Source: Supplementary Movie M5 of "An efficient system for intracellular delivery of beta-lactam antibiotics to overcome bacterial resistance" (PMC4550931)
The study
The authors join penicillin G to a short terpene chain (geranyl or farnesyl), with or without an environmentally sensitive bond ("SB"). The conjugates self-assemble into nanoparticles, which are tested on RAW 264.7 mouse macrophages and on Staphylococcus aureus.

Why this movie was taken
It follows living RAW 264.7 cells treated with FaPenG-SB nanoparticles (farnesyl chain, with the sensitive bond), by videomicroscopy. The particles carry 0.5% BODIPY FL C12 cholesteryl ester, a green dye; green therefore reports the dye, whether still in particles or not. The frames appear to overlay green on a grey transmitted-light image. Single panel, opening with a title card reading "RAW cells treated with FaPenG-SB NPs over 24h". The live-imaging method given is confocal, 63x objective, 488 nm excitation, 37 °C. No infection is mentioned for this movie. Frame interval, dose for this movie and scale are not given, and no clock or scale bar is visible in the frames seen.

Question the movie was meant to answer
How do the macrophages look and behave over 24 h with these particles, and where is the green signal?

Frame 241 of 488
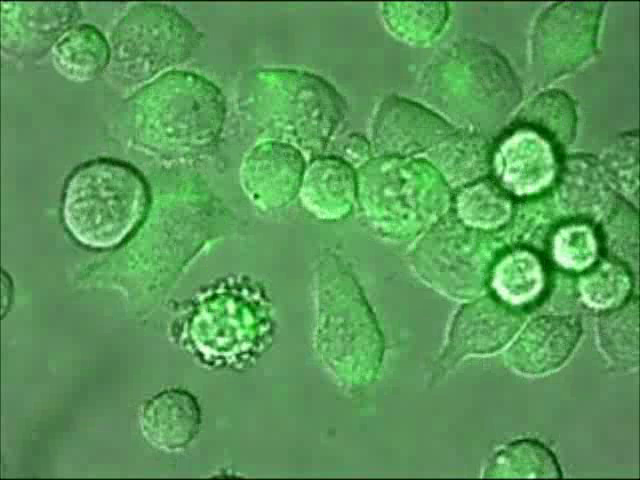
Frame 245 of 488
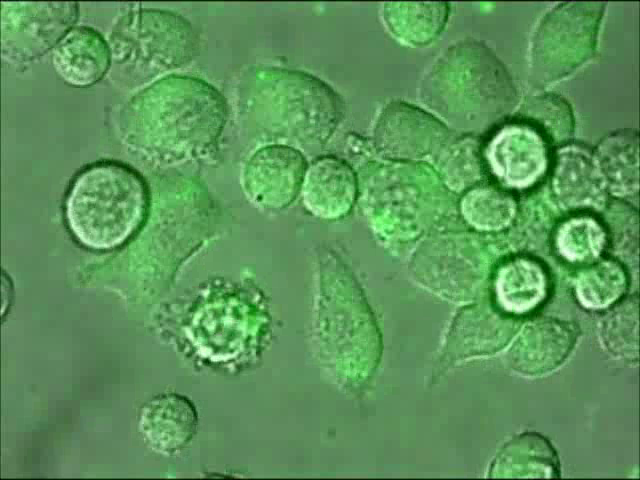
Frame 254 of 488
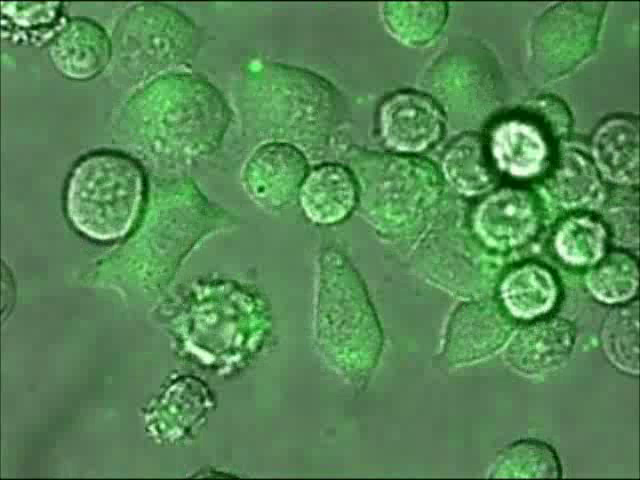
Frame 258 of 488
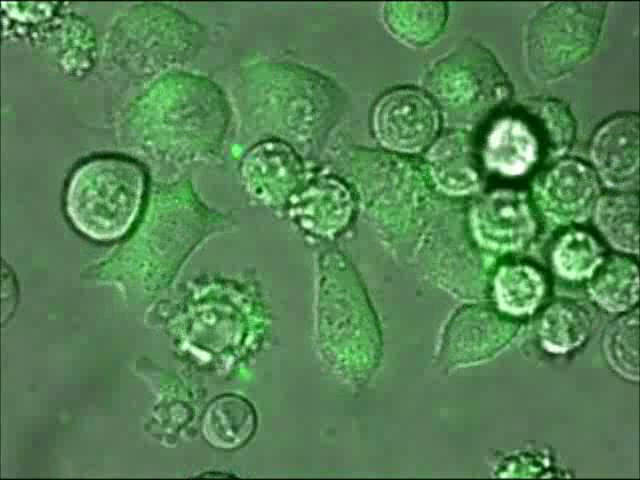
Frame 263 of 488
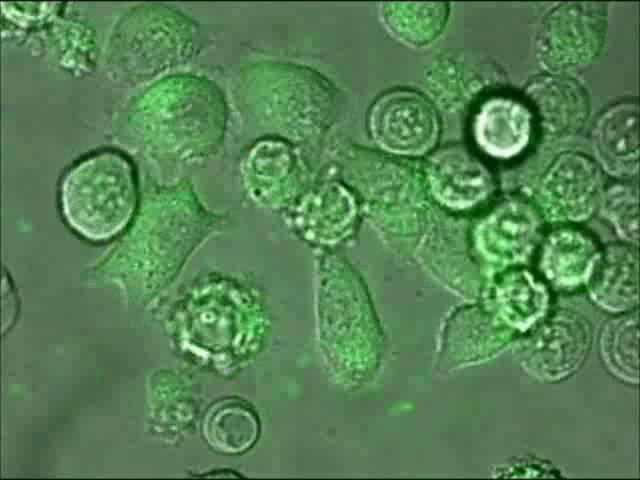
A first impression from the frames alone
Nearly every macrophage dies after a lag, inside a limited window. Seen: cells reshape and stay mostly intact at frames 211-237, one blebs by 241, most are blebbing or swelling by 288, the last intact outlines fail by about 335-350, and nothing recovers or moves afterwards. The background mentions no infection or toxicity, so near-total loss in a movie of a drug carrier is unexplained. Inference: a lag followed by many failures suggests a stress that builds to a threshold, such as lysosomal or membrane loading with amphiphile, products of the sensitive bond, or light and culture stress. A purely immediate detergent effect is less likely. There are no untreated or unilluminated controls.

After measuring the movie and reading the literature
Nanoparticle-treated macrophages die; the paper says so
In the one movie of these particles, all 18 macrophages that could be followed blister, swell or collapse, starting roughly 5 to 11 hours after dosing, and the source paper already presents the movie as evidence of toxicity.

The controls that would identify the cause (untreated, dye-only, unilluminated, free farnesylacetic acid) were not filmed and cannot be run here. What follows separates what is seen from what is inferred.

Seen: the movie proper starts at frame 211 and has about 65 distinct images. Macrophages are intact and moving at first. Cell G blisters at frame 241; eight of the 18 followed cells fail at 254-263; others follow at 271-288; D and H last, at 305-314. All 18 of 18 followed cells fail, 17 with usable times. The last balloons go at 331-335. Cell patches then become nearly identical from image to image (0.95-1.00 over the last 20 steps in 18 of 18), without recovery to 486. About a dozen edge and cluster cells were not scored, so I do not claim every cell. Times are one unblinded eye reading; automatic measures date the frozen end state but not the failure, because ordinary early movement scores as strongly.

The legend says one image every 15 min from 3 h to 24 h. That needs 85 images. On the literal or the stretched clock, failure starts about 5 h after dosing, has a median of 6-7 h, and its last onset is at 9-11 h.

The first reader called the loss unexplained. The paper reports it: cells did not survive, this movie is cited, and the particle was dropped. It blames farnesylacetic acid released from the sensitive bond. IC50s fit: FaPenG-SB 22, against 72.5 for GePenG-SB and 112 for FaPenG; SqPenG-SB is similar at 18. Release data partly fit: FaPenG-SB releases fast and FaPenG slowly, but GePenG-SB releases as fast and is less toxic, so chain length must matter too. The reader's threshold idea is plausible and untested; the movie cannot separate membrane from lysosomal loading.

Against a pure particle effect: the referenced dose, 25 micrograms/mL, is near the IC50, yet loss of followed cells is total. Light or stage culture may contribute. The other four movies show no bursting, but use other particles, start at 2 or 5 h and have unstated intervals. Fig. 3 shows intact cells at 24 h for two other particles, not for FaPenG-SB.

The closest outside paper opened, PMC6345847, already shows delayed, spread-out nanoparticle death with markers. The observation is confirmed, ordinary, and already in the source paper. Only the timing and image-count mismatch are added. Interest is low.

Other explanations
1. Light on the dye, or stage culture (heater only mentioned, no CO2 control described, 0.5% serum): about 10% as main cause, about 35% as contributor. For: no control for either; loss more complete than the IC50 suggests. Against: MTT toxicity in wells not imaged by time-lapse; intact FaPenG and GePenG-SB cells carrying the same dye at 24 h, Fig. 3B, though not shown to have been lit repeatedly and in different particles.

2. Whole-particle or lysosomal loading without bond cleavage: about 10-15% as main agent. For: delayed nanoparticle death is known elsewhere. Against: FaPenG spots sit in intact cells at 5 h, and FaPenG is about five times less toxic. No lysosomal marker; not tested.

3. Immediate detergent lysis: under 3%. Cells keep outlines and move until about 5 h after dosing.

4. Focus, codec or splice artefact: under 2%. Failures are cell by cell, over about 18 images, and persist.

5. Penicillin itself: under 2% (PenG IC50 >100).

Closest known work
Nearest: PMC4550931 (source, opened). Same movie, same death, same main explanation. Left as new: only per-cell timing (17 cells), the frozen end state, and the image-count mismatch.

PMC6345847 (opened, passages): single-cell event times after 58 nm amino-polystyrene particles in A549 and Huh7. Same: hours of lag, cell-to-cell spread. At 25 micrograms/mL early markers peak at 11-13 h, late ones at 16 and 21 h; at 100, 5-9 h. Differs: other particle, other cells, and death markers used.

PMC5764903 (opened, passages): squalene conjugate assemblies; concerns photosensitiser delivery to cancer cells, not macrophage death.

PMC5936715 and PMC7150486 (openings only): lysosome-dependent death with amine-polystyrene; carbon-black necrosis by lysosomal permeabilisation. Different materials.

The squalene-penicillin paper the source cites for similar toxicity was not found in open-access searches.

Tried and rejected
Green intensity as death readout: background jumps too. Difference maxima or 'last active frame' per patch as time of death: movement, neighbours and debris enter the patch. Patch similarity as time of death: normal movement at 216-224 scores as low as failure, so it was kept only for the frozen end state. First strip set mis-centred, redone. M1-M4 as matched survival controls: other particles, unstated intervals. Searches on farnesyl toxicity, phototoxicity and lipotoxic swelling gave nothing closer. My earlier draft said FaPenG-SB is the most toxic terpene particle and FaPenG is uncleavable; both were wrong.

